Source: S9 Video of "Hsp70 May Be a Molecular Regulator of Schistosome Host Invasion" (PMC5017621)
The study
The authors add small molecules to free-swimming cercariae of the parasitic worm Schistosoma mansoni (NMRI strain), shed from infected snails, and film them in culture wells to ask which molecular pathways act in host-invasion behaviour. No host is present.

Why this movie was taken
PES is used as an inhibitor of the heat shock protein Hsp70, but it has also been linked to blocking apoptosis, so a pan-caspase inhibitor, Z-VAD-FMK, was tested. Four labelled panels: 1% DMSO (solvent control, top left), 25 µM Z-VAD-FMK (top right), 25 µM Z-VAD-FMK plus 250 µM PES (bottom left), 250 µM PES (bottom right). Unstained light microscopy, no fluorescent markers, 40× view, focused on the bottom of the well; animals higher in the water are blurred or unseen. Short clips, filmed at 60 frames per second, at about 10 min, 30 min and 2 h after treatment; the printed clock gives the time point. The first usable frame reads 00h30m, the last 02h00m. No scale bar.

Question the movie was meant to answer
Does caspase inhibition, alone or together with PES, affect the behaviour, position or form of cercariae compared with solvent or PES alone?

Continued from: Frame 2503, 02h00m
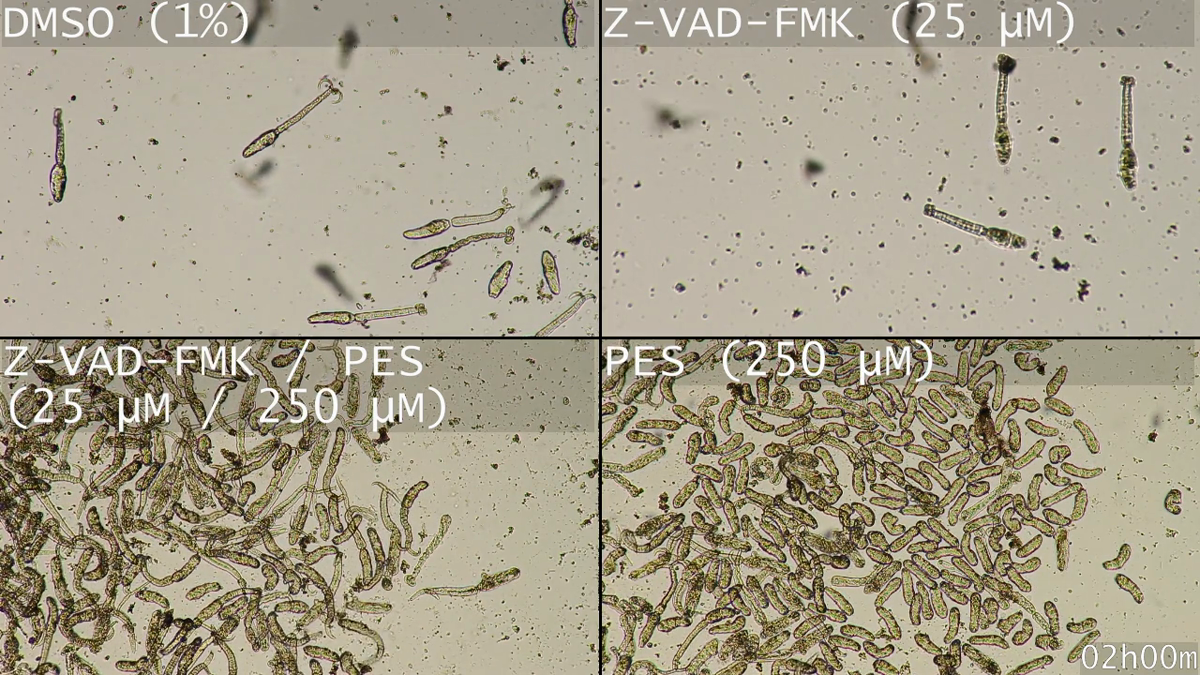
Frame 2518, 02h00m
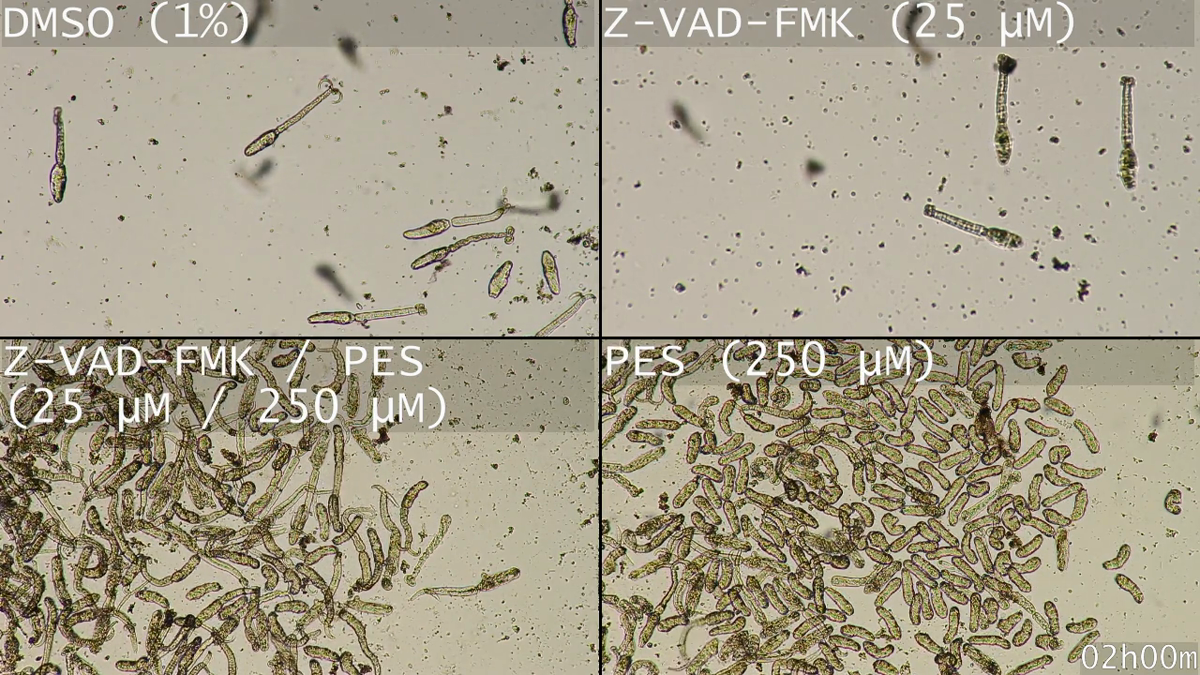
In this quarter second, fast movement is confined to larvae that still have tails. A suspended DMSO larva opens from a tight hairpin toward an L, one long arm sweeping down to cross the tail fork of a resting neighbour, which does not react. A suspended larva under Z-VAD-FMK bends into a U and then straightens. Both turn almost in place, so these are probably single strokes or reorientations rather than travel, and caspase inhibition leaves this fast bending intact.

Fast strokes have not vanished under PES either. In the combined treatment, a tailed larva at the crowd's margin swings from a deep bend to nearly straight, and a neighbour stretches out full length, although most others stay put. In PES alone, one of the few larvae with a tail flicks it into a broad curve, while the tailless bodies barely change and the isolated ones keep their C and kinked shapes. The tail is probably the faster motor, so shedding it would leave mainly slow body-wall bending. Keeping a tail is clearly not enough for sustained swimming, since these strokes carry the larvae almost nowhere. The window is very short, and no tail is seen to detach.

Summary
Cercariae live on stored glycogen and normally alternate swimming with rest; a muscular forked tail propels a head that can also bend independently. The file also holds a 10-minute clip before the notes begin. Larvae in both PES wells already writhe there, with sweeping tails but no dense clumps, while most DMSO and Z-VAD-FMK larvae on the bottom rest. At 30 minutes DMSO and Z-VAD-FMK larvae keep this stop-and-go pattern. PES, with or without Z-VAD-FMK, crowds larvae at the bottom; heads round and lengthen, tails and forks curl, and many join dense clumps with tails attached. In both PES wells about 37% of the larval area changes outline within a twelfth of a second, against about 2% in DMSO. This suggests disturbed neuromuscular control, with tangling and perhaps adhesion holding the clumps.

The next 90 minutes are not shown. By 2 hours fast movement has dropped to about 6% with the combination and 2–3% with PES alone, though slow bending goes on. Most larvae in the PES-alone field are tailless; with Z-VAD-FMK added, many tails remain. Larvae in DMSO or Z-VAD-FMK alone mostly keep their tails and can still swim. No shedding event is seen.

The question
The movie answers partly. Z-VAD-FMK alone does not reproduce the PES response: larvae rest or swim much like DMSO controls at all three times. It also does not visibly prevent PES-induced writhing at 10 minutes, crowding, writhing or clumping at 30 minutes, or the slowing by 2 hours. Blocking caspases is therefore unlikely to explain how PES produces that behaviour. The one visible difference is form at 2 hours: more tails remain with the combination than with PES alone. This is weak evidence for a Z-VAD-FMK effect, because a PES-alone well in another of the study's movies also keeps many tails at 2 hours. The combination field is more crowded at 10 minutes, but PES larvae gather in patches, so one field per well cannot show that Z-VAD-FMK speeds sinking. There are no replicate counts and no check of caspase inhibition, and Hsp70 itself is not tested.

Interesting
First, PES excitation is transient. Fast writhing is strong at 10 to 30 minutes and mostly gone by 2 hours, with or without Z-VAD-FMK. Another PES-alone well slows similarly, from about 70% at 35 minutes to 7% at 2 hours, with many tails still on, so tail loss is not required. Exhausted glycogen, neuromuscular block or toxicity could each explain it. Confidence is high for the slowing, low for its cause. Glycogen and ATP assays, and drug washout at several times, would separate these.

Second, detached heads in PES alone bend without touching neighbours. They probably retain a working motor circuit, and may be starting transformation rather than dying. Confidence is high for movement, low for transformation. Viability dyes, water tolerance, surface-coat staining and culture in schistosomulum medium would distinguish these.

Third, tail loss and clump loss may vary by well and by field. The clumps seen at 30 minutes are absent from the 2-hour PES-alone field, but in another PES-alone well a dense clump lasts to 4 hours while many loose larvae around it become tailless. A change of field could therefore explain the missing clumps here. Caspases, or the other cysteine proteases Z-VAD-FMK can hit (PMC9304259), might still weaken the head–tail junction. Confidence is moderate for the variation, low for a protease role. Blinded tail counts across whole replicate wells, with caspase-selective and cathepsin inhibitors plus activity assays, would test it.

